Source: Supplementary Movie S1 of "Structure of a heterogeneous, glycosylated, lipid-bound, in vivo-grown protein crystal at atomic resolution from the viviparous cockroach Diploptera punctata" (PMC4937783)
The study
The authors work on milk proteins of the viviparous cockroach Diploptera punctata. The mother secretes a liquid milk from the wall of her brood sac and the embryos drink it. Earlier work showed that protein crystals then form in the embryo's midgut (reported size up to 10 × 10 × 30 µm). The authors collect these crystals for X-ray diffraction and mass spectrometry.

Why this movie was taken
It documents the dissection used to obtain crystals. Embryos are taken from the brood sac of a 54-day-old female, the head and the end of the abdomen are cut off, and the midgut is freed into insect Ringer's solution; a cut is then made in the midgut. No genetic modification, drug treatment or fluorescent marker is described. The imaging mode of the movie is not stated; a related still in the paper used polarized microscopy, in which the crystals are birefringent. Single view; no clock, labels or scale bar in the frames shown, and frame interval and duration are not given.

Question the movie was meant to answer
What happens to the midgut and its contents once the wall is cut?

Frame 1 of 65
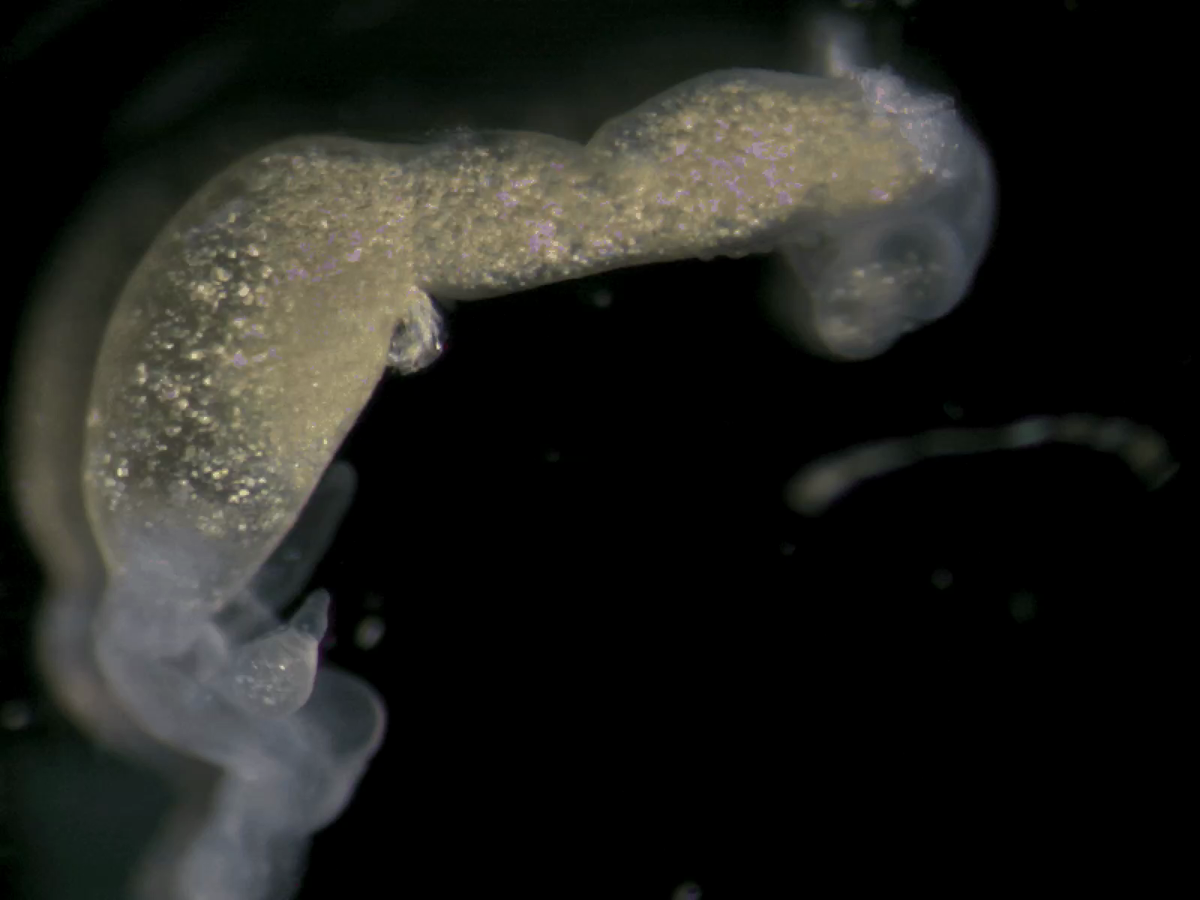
The embryonic midgut is serving here as a nutrient store: a thin-walled epithelial tube packed with food the embryo drank from its mother. In *Diploptera*, the brood sac wall secretes a liquid milk rich in glycosylated, lipid-binding lipocalin-like proteins. Earlier work showed that these proteins crystallise in the midgut after swallowing, probably because they become so concentrated there. Crystals hold much protein in little volume and could release it gradually as they dissolve and are digested, with the epithelium absorbing the products.

The isolated gut is still a filled, distended tube. Countless bright grains crowd the lumen, dense enough to look continuous in the narrower limb, but separately visible in the wider one, where the contents are sparser. They are probably milk crystals, glinting by scattering or birefringence, though single facets are not resolved. The clear rim around them is the gut wall. The paler, nearly grain-free tissue at both ends is probably foregut and hindgut, and the blunt finger-like lobes at one end may be gastric caeca.

A small glistening tuft with ragged lips around a dark hollow projects from the inner bend. It is probably the edge of a cut already made, though loosely attached tissue could look similar. The surrounding fluid holds few particles, so the gut has lost almost nothing yet. What leaves next will show whether the crystals are loose in the lumen or held by cells or matrix.

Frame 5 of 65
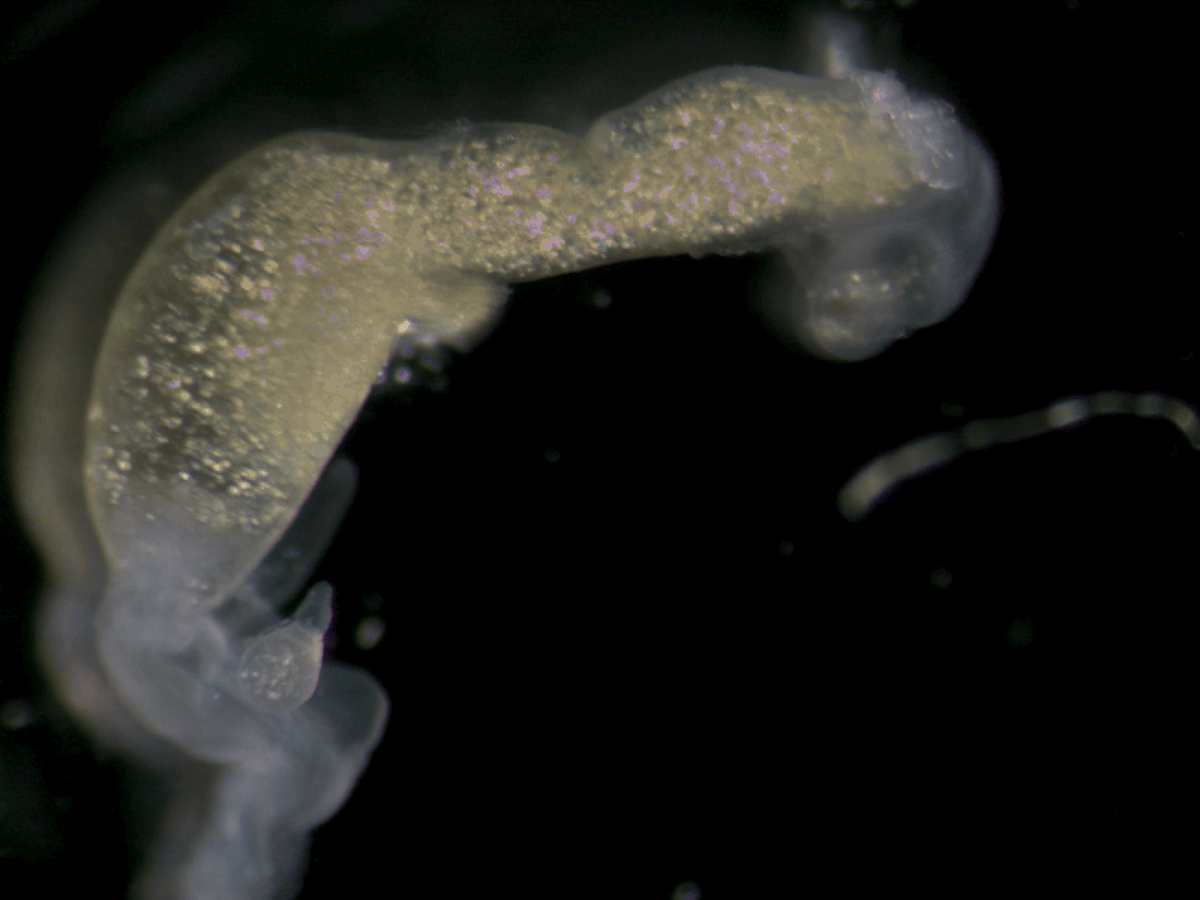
The midgut wall is open at the inner bend and its contents are starting to come out. The small tuft there first swells into a rounded bulge, then spreads into a smooth-edged lobe that folds outward along the narrower limb, and a small cluster of separate bright grains appears just outside it.

The lobe grows steadily out of the lumen and has its texture, so it is probably packed contents, perhaps with some everted wall at its base. Two forces could drive this: pressure from the packed lumen, and tension in the wall, which in insect midguts includes a thin muscle layer around the epithelium. The frames cannot separate them.

The escaping grains come away individually, suggesting that at least some crystals lie loose in the lumen. Most remain inside and both limbs stay distended, so release is still local. The grains in the wider limb shift together and keep their arrangement, so the gut as a whole has moved slightly, and no flow of contents within that limb can be seen yet.

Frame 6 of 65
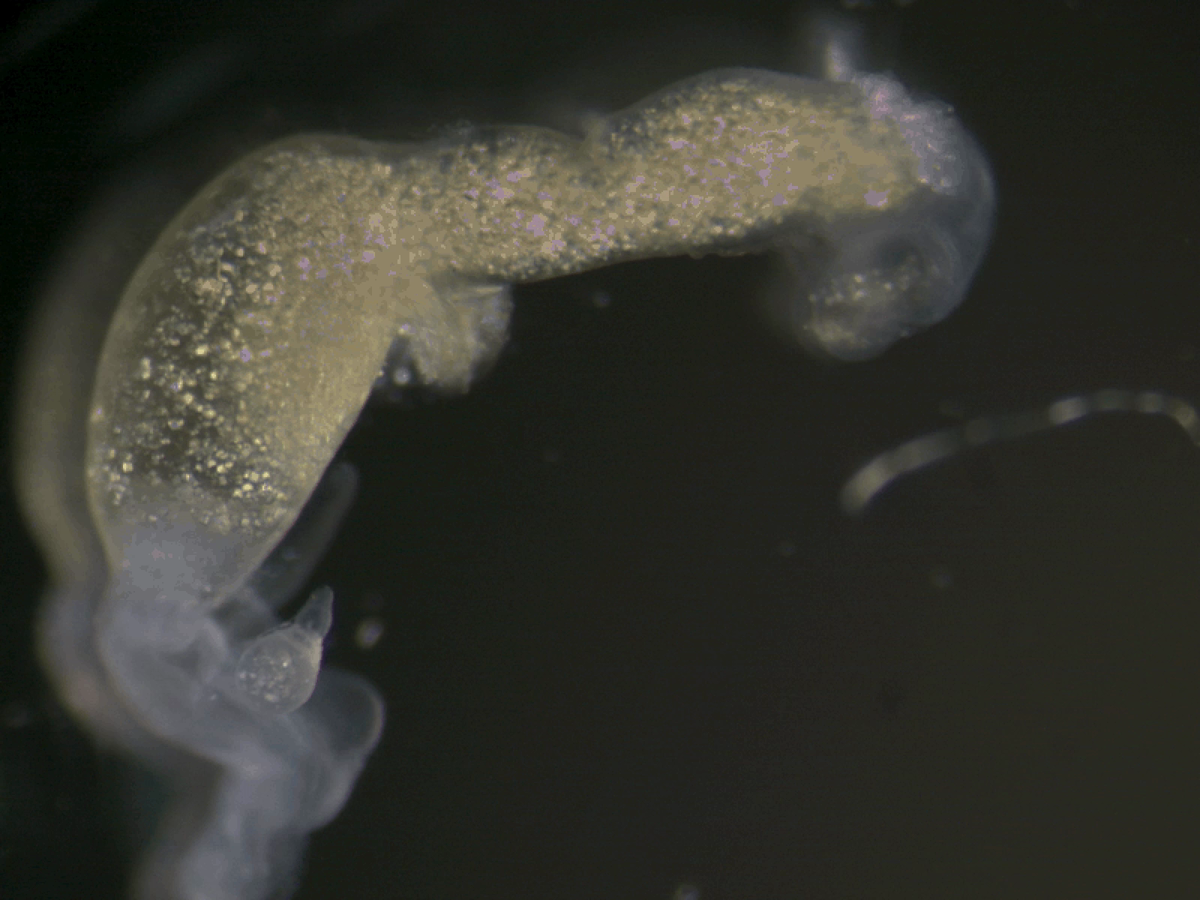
The midgut is now pushing its contents out of the wound as a coherent mass. The smooth lobe of the previous frame has broadened and swings away from the narrower limb into the Ringer's, with a grainy, ragged free edge and a texture continuous with the packed lumen.

The lobe holds together rather than scattering, which suggests that the densely packed crystals move as a slurry, probably bound by viscous residual milk or a gut matrix. Only a few separate grains lie beside it.

Release is still local. Grains in the wider limb keep the same arrangement relative to each other, and both limbs remain distended, so the material probably comes from close to the cut. The streaking those grains showed before has gone without any rearrangement, so it was blur or a small movement of the whole gut, not flow inside it.

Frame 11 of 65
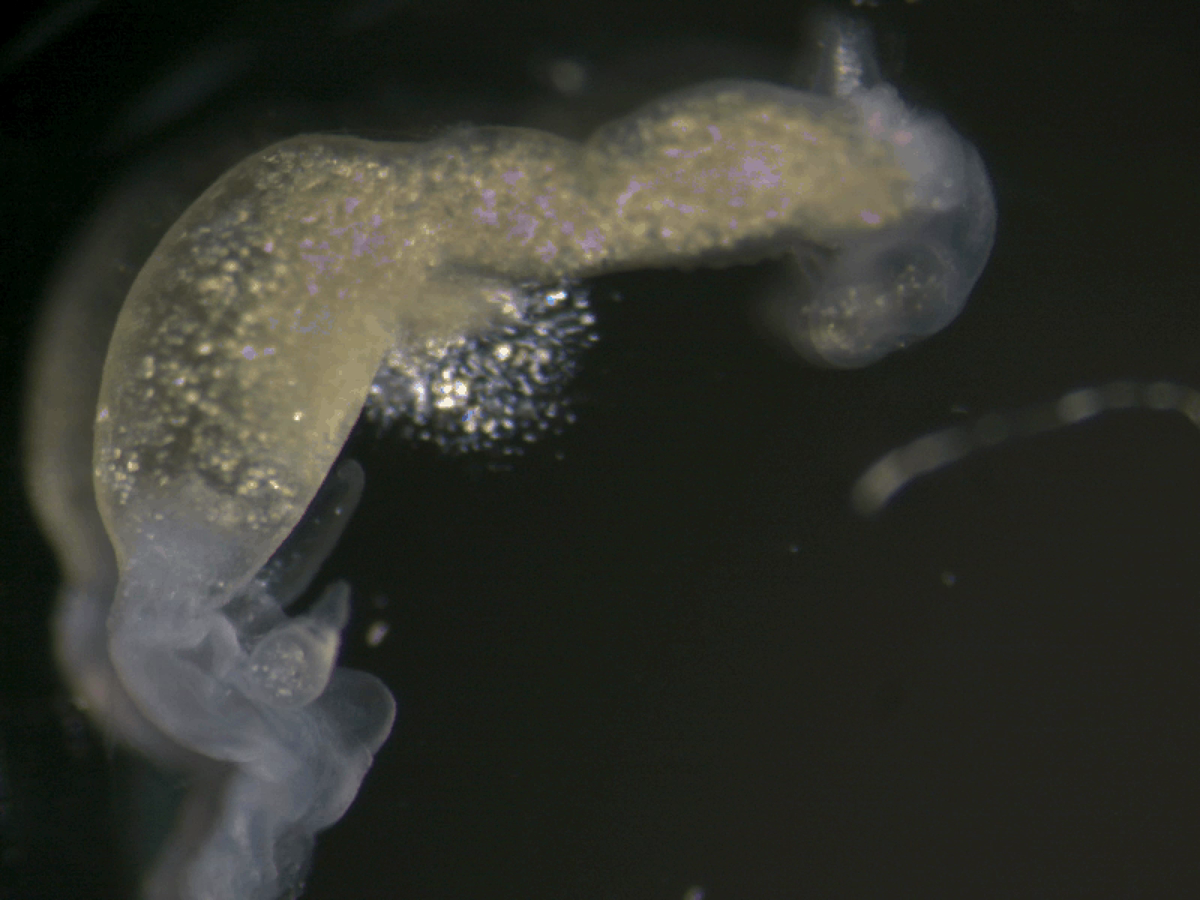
The midgut's extruded contents are coming apart into loose particles, so whatever held the lobe together was weak. The compact lobe enlarges slightly, then its outer edge quickly breaks into separate bright grains, and the cloud goes on widening more slowly beside the wound. This corrects the earlier emphasis on a gut matrix: the grains were probably just crowded together in viscous milk, which the Ringer's dilutes. They are probably milk crystals. They glint strongly and do not visibly dissolve over this interval, but their facets are still unresolved.

A smoother tongue remains at the cut and changes direction as the cloud grows. It may be a stream of still-packed contents feeding the cloud, or a flap of wall moved by the outflow. Both limbs stay distended, so the gut still holds most of its store, and residual pressure or wall tension could keep driving release. The focus has moved toward the cloud, so the blurred grains inside the gut do not show that it is emptying.

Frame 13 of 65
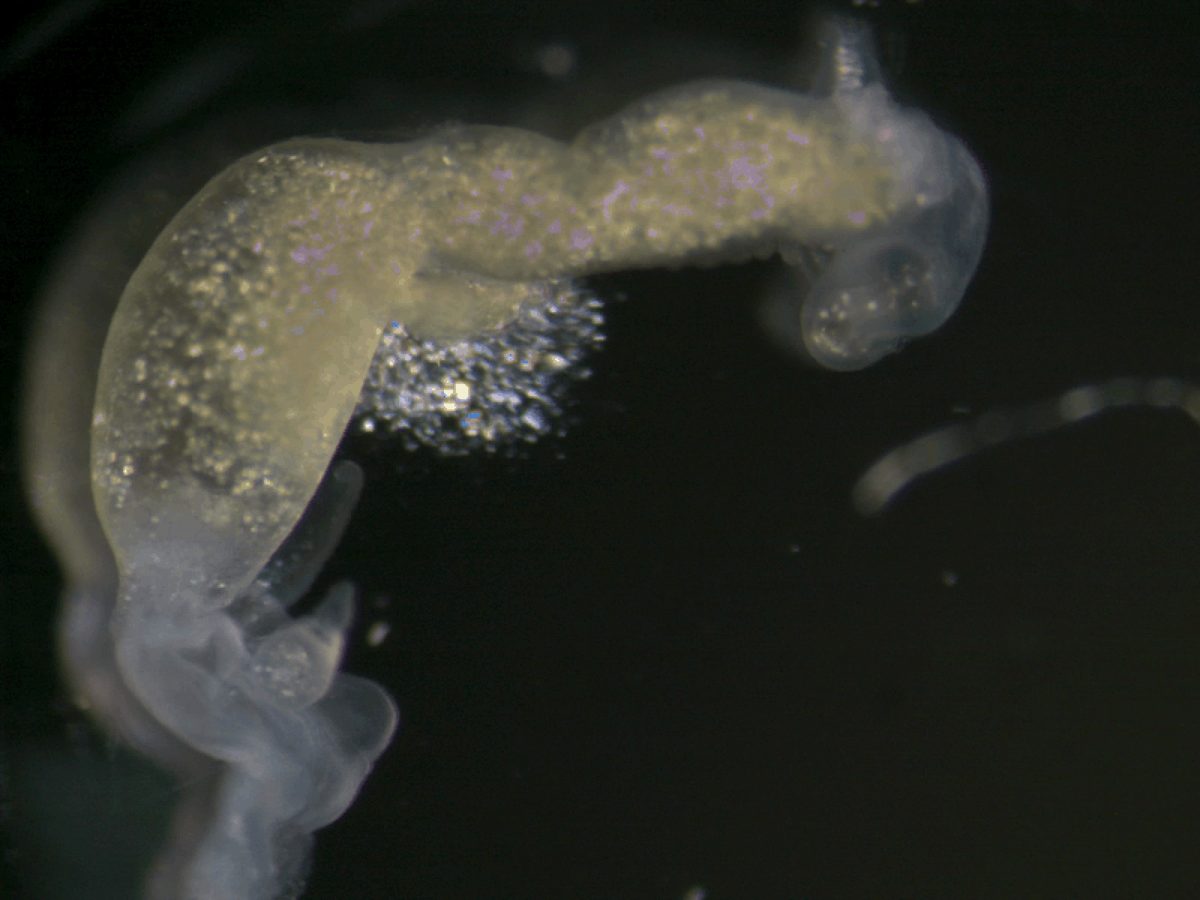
The midgut keeps discharging its store, but slowly now: the crystal cloud widens only slightly, and fresh grains lie in the corner where the tongue meets the wider limb. Crystals of the reported size are too large to diffuse noticeably, so they are probably carried by weak outflow and settling rather than dispersing on their own. They stay bright and separate, with no sign of dissolving in the Ringer's.

The tongue has lengthened and kept a smooth, rounded edge while the material around it came apart. A stream of packed contents resupplied from the lumen, or a tethered flap of gut wall lined with contents, could both keep this shape; the frames do not yet separate them.

The gut bends and shifts slightly while the loose strand nearby stays still. This could be muscle contraction, recoil as pressure falls, or handling. Both limbs remain full, so only a small share has escaped.

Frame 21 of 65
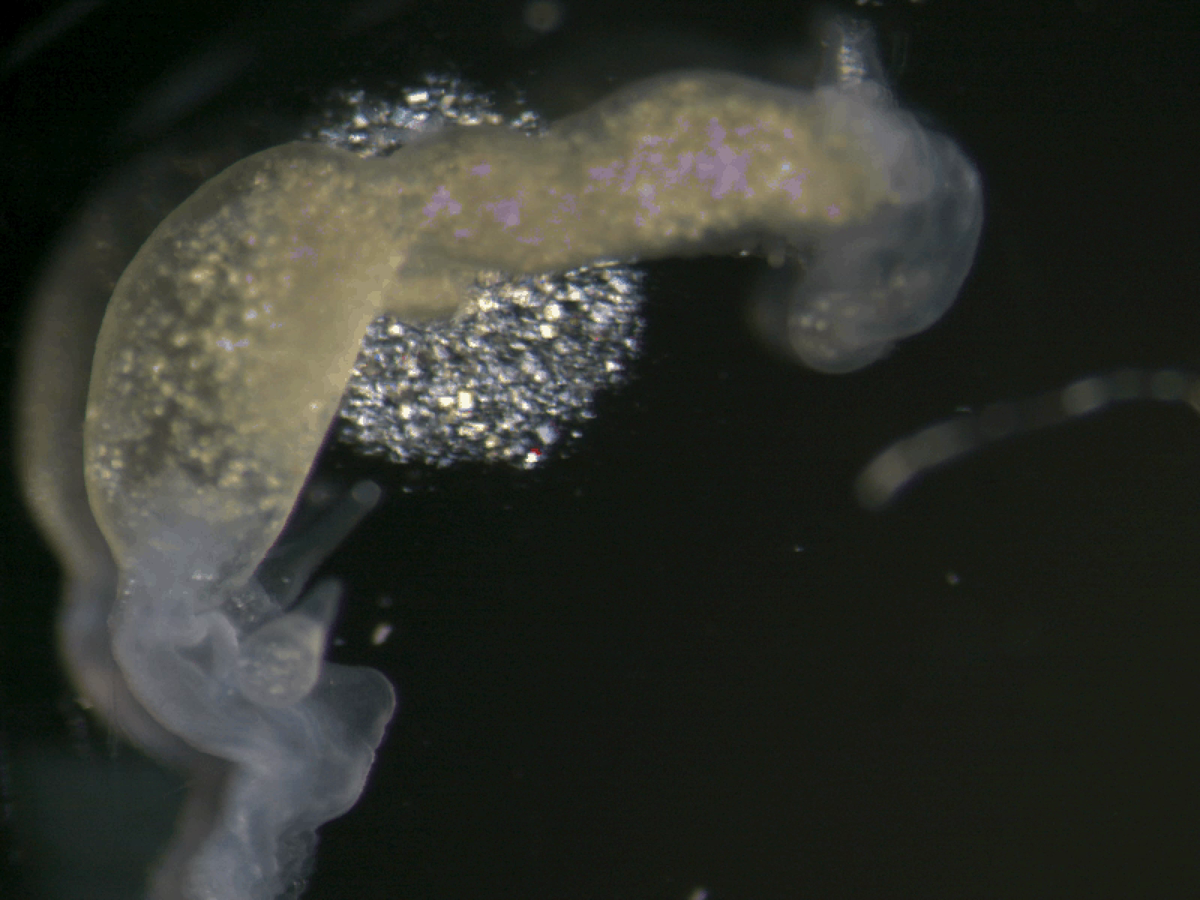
The midgut is still expelling its store, and crystals now collect on both sides of it. A second cloud appears beyond the outer bend and keeps widening, while the first becomes denser and slowly extends along the narrower limb. The outer wall stays smooth with no visible tear, so crystals are probably spreading under the gut from the cut, although a hidden opening on its underside is possible.

Within the first cloud, one large blocky grain stays almost still while new grains gather around it. Crystals have therefore probably settled on the dish floor, with outflow adding more. Several now look angular, which strengthens their identification as milk crystals, and they persist in the Ringer's.

The tongue sheds grains at its tip, then shortens and becomes blunt. It is therefore more likely packed contents breaking up faster than they are replaced than a flap of wall, though a flap could have retracted. Both limbs still hold most of their contents, so pressure or wall tension probably continues to drive release.

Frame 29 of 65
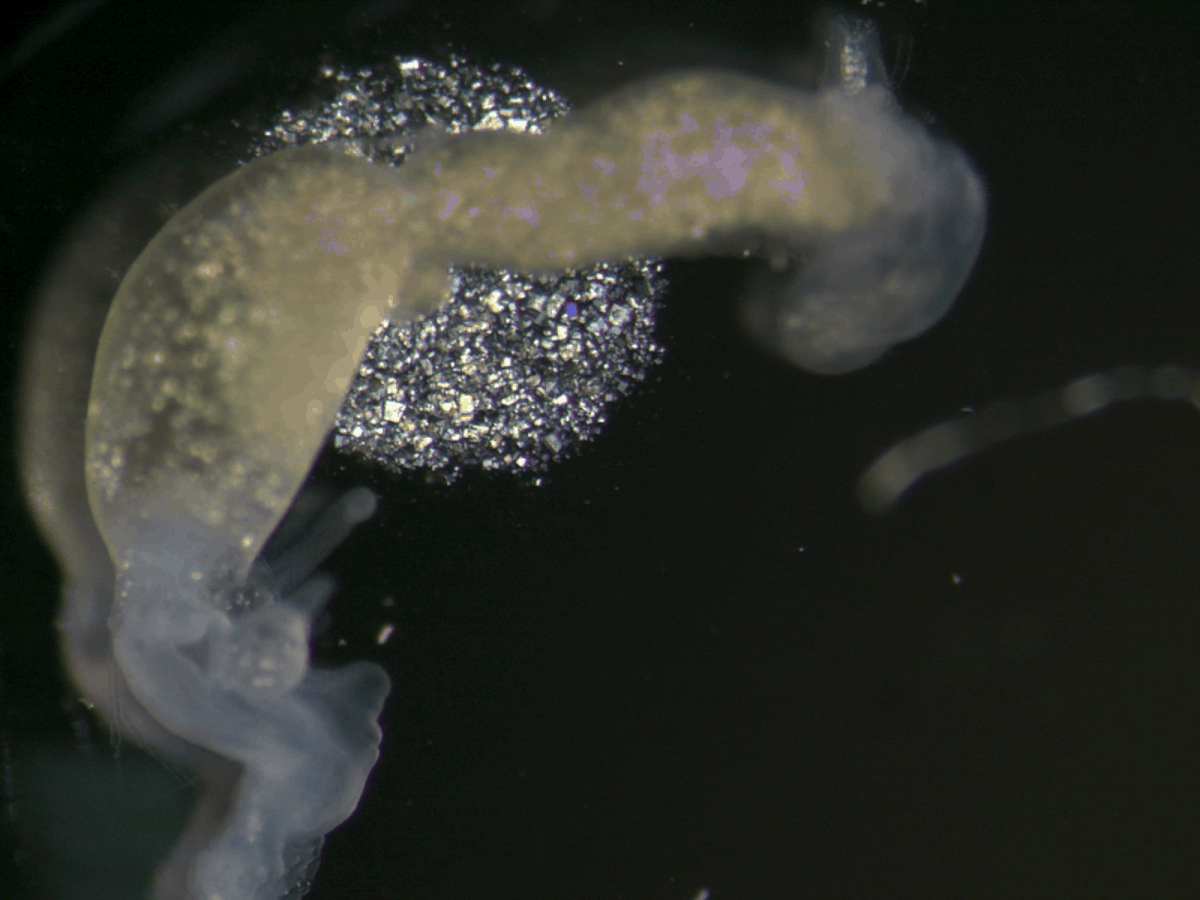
The midgut goes on losing its contents slowly, and the escaped material is now clearly crystalline. The grains have become sharp-edged, flat-faced blocks of very mixed sizes, partly because the streaking of the previous frame has gone. Mixed sizes would fit crystals that nucleated at different times as the embryo kept drinking, though breakage could add small pieces. Facets stay crisp, so the Ringer's is not visibly dissolving them. One crystal changes hue while barely moving, probably by tilting slightly, as a birefringent or reflective facet would.

The tongue soon breaks back to a short, ragged stub and then roughly holds its length. That fits packed contents crumbling about as fast as they emerge. The cloud beyond the outer bend grows proportionally more than the inner one, whose largest blocks hardly move. New outflow is therefore probably being directed beneath the gut, past crystals already settled. Both limbs remain full, so much of the store is still inside.

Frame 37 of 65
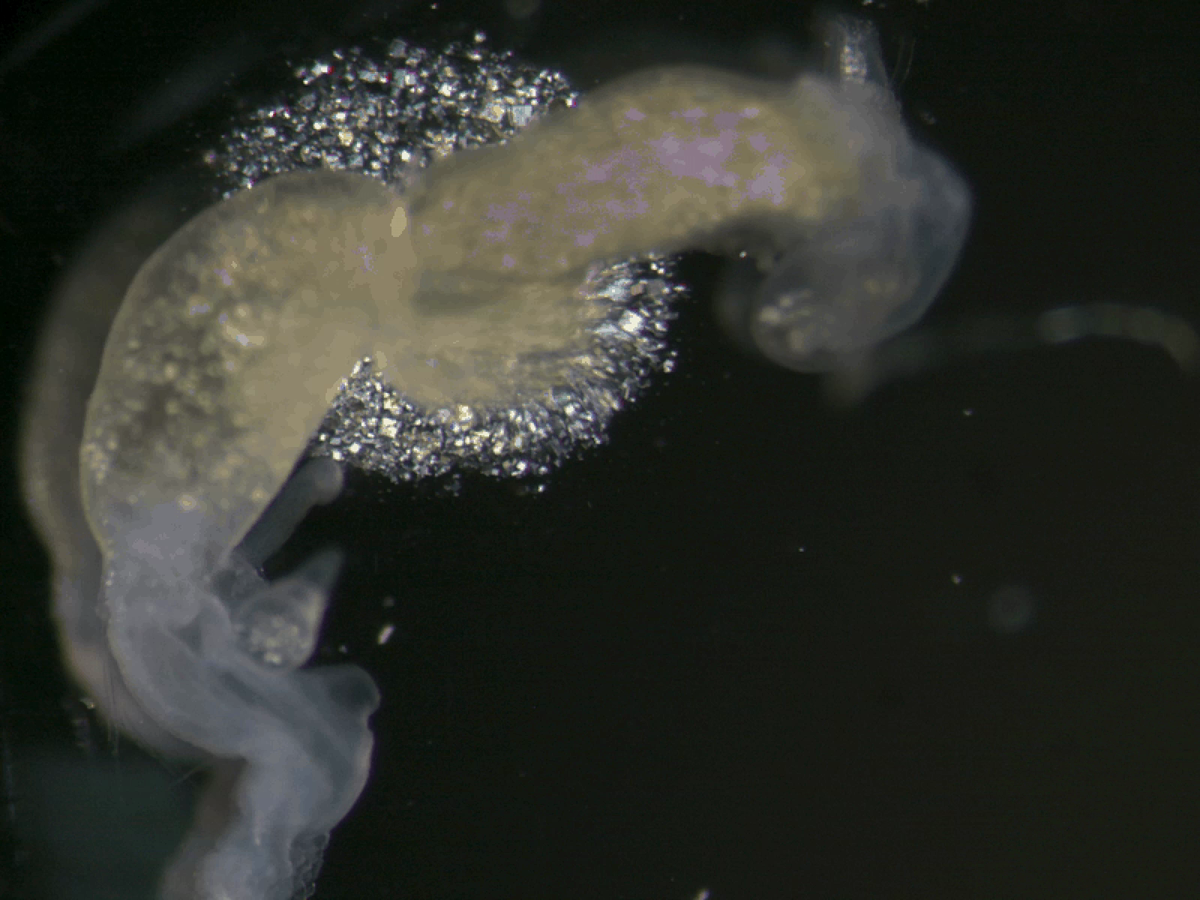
The midgut abruptly releases a much larger share of its store, and this burst is probably forced by handling rather than by its own pressure. For most of the interval the stub of packed contents only lengthens slightly. Then blurred instruments appear near the gut, and within a frame or two a broad tongue pours from the cut along the narrower limb. The instruments may have widened the cut or squeezed the gut; their contact with it is not visible. A new crease at the bend and the displaced loose strand fit handling and stirred fluid.

The tongue is continuous with the lumen, streaked along its length, and frays into moving crystals at its tip. This supports the slurry reading over a wall flap: crystals leave packed in residual milk and separate as Ringer's mixes in. It covers part of the older cloud, whose blocks at the near margin barely move, as expected for settled crystals. Both limbs still look full, so much of the store remains inside.

